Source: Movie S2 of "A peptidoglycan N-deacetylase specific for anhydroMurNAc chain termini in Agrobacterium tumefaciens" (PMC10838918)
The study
The authors study how peptidoglycan glycan chains end in A. tumefaciens, a rod-shaped plant pathogen that grows from one pole, and examine the protein MdaA, including where it sits in the cell.

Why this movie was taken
It belongs to a pair of time-lapse movies, one phase contrast and one fluorescence, of wild-type cells carrying plasmid-encoded MdaA fused to sfGFP. Cells were induced with 0.2 mM cumate in liquid ATGN minimal medium for 2 h, then spotted on an ATGN agarose pad. The legends call Movie S1 phase contrast and Movie S2 fluorescence, but the frames of this file look like phase contrast (dark cell, bright halo, grey background), so the two may be swapped. In phase contrast the sfGFP is not visible; only cell shape and size are. Single panel; one image every 10 min, 19 images (about 3 h), played at 4 frames per second. No printed clock or scale bar; scale not stated.

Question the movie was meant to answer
Where is MdaA-sfGFP in the cell over time (fluorescence), and what does the cell itself do over the same period (phase contrast)?

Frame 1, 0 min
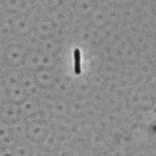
A single rod-shaped *Agrobacterium tumefaciens* cell lies on the agarose pad, its form held by a peptidoglycan wall of glycan strands cross-linked by short peptides between the inner and outer membranes. From other work, this species inserts new wall mainly at one pole, the new pole left by the last division, rather than along its sides as *E. coli* does. Later in the cycle, synthesis moves to mid-cell, where the FtsZ-directed machinery builds the septum and two new poles (PMC8546619). Strands must also be ended or cut, in many bacteria by lytic transglycosylases that leave anhydro-MurNAc ends, and the study asks how this happens here and where MdaA sits.

The cell carries MdaA-sfGFP induced for 2 h, but phase contrast reports only its dense body, so the fusion's position cannot be read here. The cell is uniformly dark and intact, about five times longer than wide, with rounded ends and no bulging or lysis, so the fusion has not grossly deformed it. A very slight, broad waist near the middle could be early constriction, but no deep furrow confirms it. Which pole is growing cannot be told from one image; later elongation and division should show that.

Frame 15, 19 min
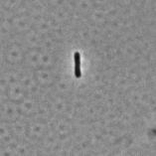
The cell has lengthened by about 4% in its first 19 minutes on the pad, a small but real gain, while its width is nearly unchanged and its body stays dense and intact. In liquid ATGN at 28 °C this species doubles in about 2 h (PMC3577659), which would add roughly 12% in the same time. The cell may be adjusting from liquid culture to agarose, may be cooler on the microscope, or may be in a phase when little new wall adds length.

The slight mid-cell waist persists but has not deepened. It remains compatible with early constriction, in which septal synthesis is only starting to draw the envelope inward, but a fixed irregularity in the wall would look the same. The cell's small displacement is not swimming: a neighbouring object at the field edge shifts equally, which points to stage or pad drift. The gain is too small to assign to one pole, so the growing pole remains unidentified.

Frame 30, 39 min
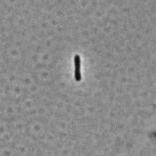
The cell is still lengthening only slowly. It has gained about 2% over this interval and nearly 6% since the start, with width unchanged. A rod doubling every two to three hours would probably have lengthened by 15–25% by now, so the slow phase is better supported than it was at 19 min. The dense, intact body argues against lysis or major loss of contents, although phase contrast cannot show how active its metabolism is.

Adjustment to the pad remains a likely explanation. The alternative is a switch from polar growth to septum building, which would slow elongation while synthesis moves to mid-cell. That predicts a deepening furrow, but the shallow waist keeps the same depth, about 85% of the neighbouring width, so constriction has not visibly advanced. The small gain appears to lie on one side of this waist, in what is becoming the longer half. That does not name a growing pole, because the waist is broad and new wall could have gone in at that half's outer end or near the waist.

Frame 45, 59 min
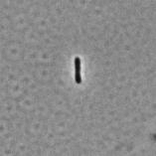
The cell remains in its slow phase, and its waist is beginning to narrow. It has gained about 2% in length over this interval and 7–8% in the first hour, with its flanks and dense body unchanged. Liquid culture doubling in about 2 h would have added roughly 40%. The gain still lies on the longer side of the waist, while the shorter half keeps its length, but this does not tell which end is the growing pole.

The waist is now the more informative feature. It has stayed near mid-cell, slightly nearer one end, and from about 50 min it has tightened from 85% to about 80% of the neighbouring width, with the shorter half bent a few degrees from the other. This modestly favours a forming division site, where septal synthesis would draw the envelope inward while polar extension is low. The change is small, though, and a fixed bend or irregularity in the wall could look similar in phase contrast. Adjustment to the pad also remains possible, and the two could overlap. A furrow that keeps deepening would support division.

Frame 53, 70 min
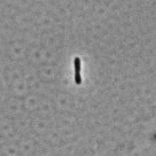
The cell now appears to be constricting. Its waist is narrower than at 59 min, with inward notches on both flanks, more marked on one side, and it remains at the same place, slightly nearer one end. A fixed wall irregularity would not be expected to deepen in place, so a division site is now the better explanation, although further narrowing should confirm it.

Underneath, the FtsZ-directed machinery is probably inserting septal peptidoglycan while hydrolases cut older strands so that the wall can fold inward and split. The single image cannot show whether MdaA takes part. The two halves are still joined by a broad dark bridge, so their cytoplasm has not visibly separated.

Length increased by only 1–2%, within error, and width away from the waist is unchanged. This fits wall synthesis directed mainly to the septum, though slow recovery on the pad may contribute. The site's off-centre position would give slightly unequal daughters.

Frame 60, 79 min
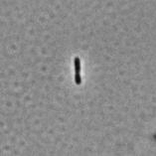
The cell is continuing to constrict. The waist has narrowed again at the same site, to about two-thirds of the neighbouring width, and now pinches in from both flanks, so the two halves look like separate rounded lobes joined by a thinner, less dense bridge. This is the further narrowing that the 70 min note asked for, and it makes division much the better reading than a fixed bend in the wall.

The envelope at the neck is probably being remodelled into two new poles. As septal synthases add peptidoglycan, hydrolases must open older wall without breaching it, and the dense, unswollen halves show no sign of leakage. Phase contrast cannot resolve whether the inner membrane has already sealed across the bridge, so cytoplasmic separation remains open.

Total length has again changed by no more than 1–2%, and the outer ends keep their shape, consistent with wall synthesis concentrated at the septum. The furrow divides the cell roughly 57:43 by length, predicting modestly unequal daughters. In other wild-type cells of this species, constrictions sit slightly toward the new pole (PMC5900048), so the shorter half may carry it, but one cell cannot show this.

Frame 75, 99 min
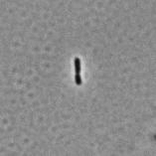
The cell is in late constriction, and its two halves look like separate daughters. The neck sharpened from about two-thirds of the neighbouring width to about 60% by 90 min and has not narrowed further by 99 min. The furrow was already deep at 79 min, so this finishes the same pinch. Septal synthases are probably completing the new end caps while hydrolases split the wall they share. The shorter half keeps the slight bend it has shown since about 40 min and does not tilt further, so the joint shows no sign of loosening.

The neck remains dark, but this does not prove a bridge. Two finished, rounded poles pressed together would blur into much the same image, so the movie can no longer tell a thin link from touching daughters, and it cannot tell whether the inner membrane has closed.

Total length is unchanged, and both halves remain dense and unswollen, so cleavage proceeds without visible leakage. The halves still divide the length at about 57:43 to 58:42. That asymmetry alone does not identify the old pole.

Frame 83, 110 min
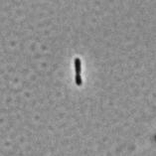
The cell remains deeply pinched, its two halves still in contact, and has not visibly advanced in these ten minutes. The link between the halves may be slightly paler and the notch on one flank a little clearer, but both differences are within the variation between neighbouring images. The bend between the halves and their division of the length, a little under 60:40, are unchanged.

The waist tightened from about 80% to 60% of the neighbouring width between 60 and 90 min and has stopped narrowing since. One reading is that a last step is now limiting: the septal wall is being completed, hydrolases are cutting the remaining shared peptidoglycan, and the outer membrane has yet to be drawn in fully. The other is that constriction has gone on, or even finished, below the optical resolution, since two touching end caps would look the same. Total length shows no gain, so neither daughter has visibly begun polar growth, and both halves stay dense, with no sign of leakage.

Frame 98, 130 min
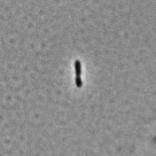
The two halves remain in contact at the same deep cleft, with no clear progress over these 20 minutes. The neck looks slightly sharper at 121 min and slightly softer again by 130 min, so that difference is probably focus rather than furrowing and reopening. The bend between the halves has not increased, so they are not swinging apart.

The deep cleft has now persisted for about 50 minutes. Visible parting of the daughters is therefore slow, but that does not show which step is late. Some shared septal peptidoglycan may remain uncut, or the outer membrane may not have finished closing. Alternatively the daughters may already be separate and simply lie end to end on the agarose, with no growth to push them apart. Generally slow metabolism on the pad, or stress from repeated imaging, could also contribute, as could excess MdaA-sfGFP, but without a control cell this movie cannot test that.

Total length is unchanged within error, so polar growth has not visibly resumed in either half. Both remain dense and unswollen, indicating that the envelope is still holding.

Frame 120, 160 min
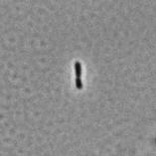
The cell has not visibly changed: the two halves still meet at the same cleft, and the neck is no thinner at 160 min than it was at 121 min. Small differences in how pale or abrupt the link looks stay within the variation seen since 90 min. Either hydrolases and outer-membrane closure have yet to finish the split, or the daughters have parted below the optical resolution and stayed end to end.

Total length and the division of the length between the halves are unchanged within error. From other work, both daughters of this species resume growth from the new poles that division creates (PMC8416486), which here would push the halves apart at the cleft. Neither the cleft nor the length shows this, so that growth has not visibly started. Incomplete separation could delay it. However, the deep cleft is now about 80 minutes old, so septum building alone explains the lack of elongation less well, and slow overall growth on the pad probably contributes. Both halves remain dense and intact.

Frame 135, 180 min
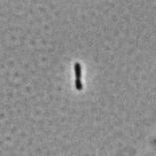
The cell ends the three-hour recording as two halves in contact at a deep cleft, neither one visibly growing. The neck is no thinner than at 160 min; it looks slightly softer at 173 and 180 min, probably from focus. The bend, the roughly 57:43 split and total length are unchanged within error.

The deep cleft has now lasted about 100 minutes without the halves parting. Uncut septal peptidoglycan or incomplete outer-membrane closure could hold the daughters together, or they may be separate and lying end to end, since phase contrast does not resolve a link that thin. The very small length gain over three hours also points to generally slow growth on the pad, and without growth little would push separated daughters apart. Excess MdaA-sfGFP or imaging stress remain untested contributors. Both halves stay dense and unswollen, so the envelope shows no sign of failing. The growing pole was never revealed, and MdaA's position must come from the fluorescence movie.

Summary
*A. tumefaciens* lengthens by adding peptidoglycan mainly at one pole, then, from other work, moves synthesis to mid-cell, where FtsZ-directed synthases build a septum and hydrolases split it into two new poles (PMC8546619). This cell did mostly the second part. It lengthened slowly, by 7–8% in the first hour and about 10% by 80 min, then stopped. Liquid culture doubles in about 2 h (PMC3577659), so this is far slower. A faint waist was present from the start. It began to tighten at about 50 min, and from 60 to 90 min the cell constricted clearly from both flanks, the neck falling from about 80% to 60% of the neighbouring width. From 90 to 180 min nothing further could be resolved: the two unequal halves, about 57:43, stayed in contact, slightly bent and not growing. The cell stayed dense and unswollen, with no visible loss of envelope integrity.

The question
This file does not show where MdaA-sfGFP sits, because it is phase contrast. The paired file, labelled Movie S1, is the fluorescence channel, so the two legends are swapped. There the fusion fills the whole cell unevenly, with no lasting focus at a pole or at the neck before, during or after constriction. Bright patches change place between images, and the signal is weaker by the end, which could be bleaching, so a weak enrichment could be missed. Phase contrast shows what the cell did meanwhile: a slightly waisted rod at 0 and 39 min, a deep furrow at 79 min, and two halves in contact at 130 and 180 min. Completed separation, daughter growth and the identity of the growing pole were not seen, and one cell gives no measure of variation.

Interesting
1. The cell furrowed over about 40 min, but its halves had not visibly parted 90 min later. Septal splitting or outer-membrane closure may be slow, or the daughters may already be separate and lying end to end, because two touching poles would look the same here. The lack of parting is clear; whether separation itself failed is not. A membrane dye and cytoplasmic photobleaching would time compartment closure; uninduced, untagged and less-exposed cells would test the fusion and the light.

2. The cell stopped lengthening once the furrow was deep. Wall synthesis may have shifted wholly to the septum, or growth may have ceased. I am fairly sure of the timing, since the gain was steady until 80 min and flat afterwards. Pulses of fluorescent D-amino acids would show where wall is still being made.

3. The length gain lies almost entirely on the longer side of the waist, while the shorter half kept its length, so the furrow ended farther off-centre. The longer half may have grown at its outer end, or wall may have been added beside the division site. From other work, constrictions sit slightly toward the new pole (PMC5900048), which would put the growing pole in the shorter half and fits growth at the longer half's outer end poorly. My confidence is low, because the early waist is broad. Track a pole marker and a fluorescent FtsZ compatible with sfGFP in many cells.

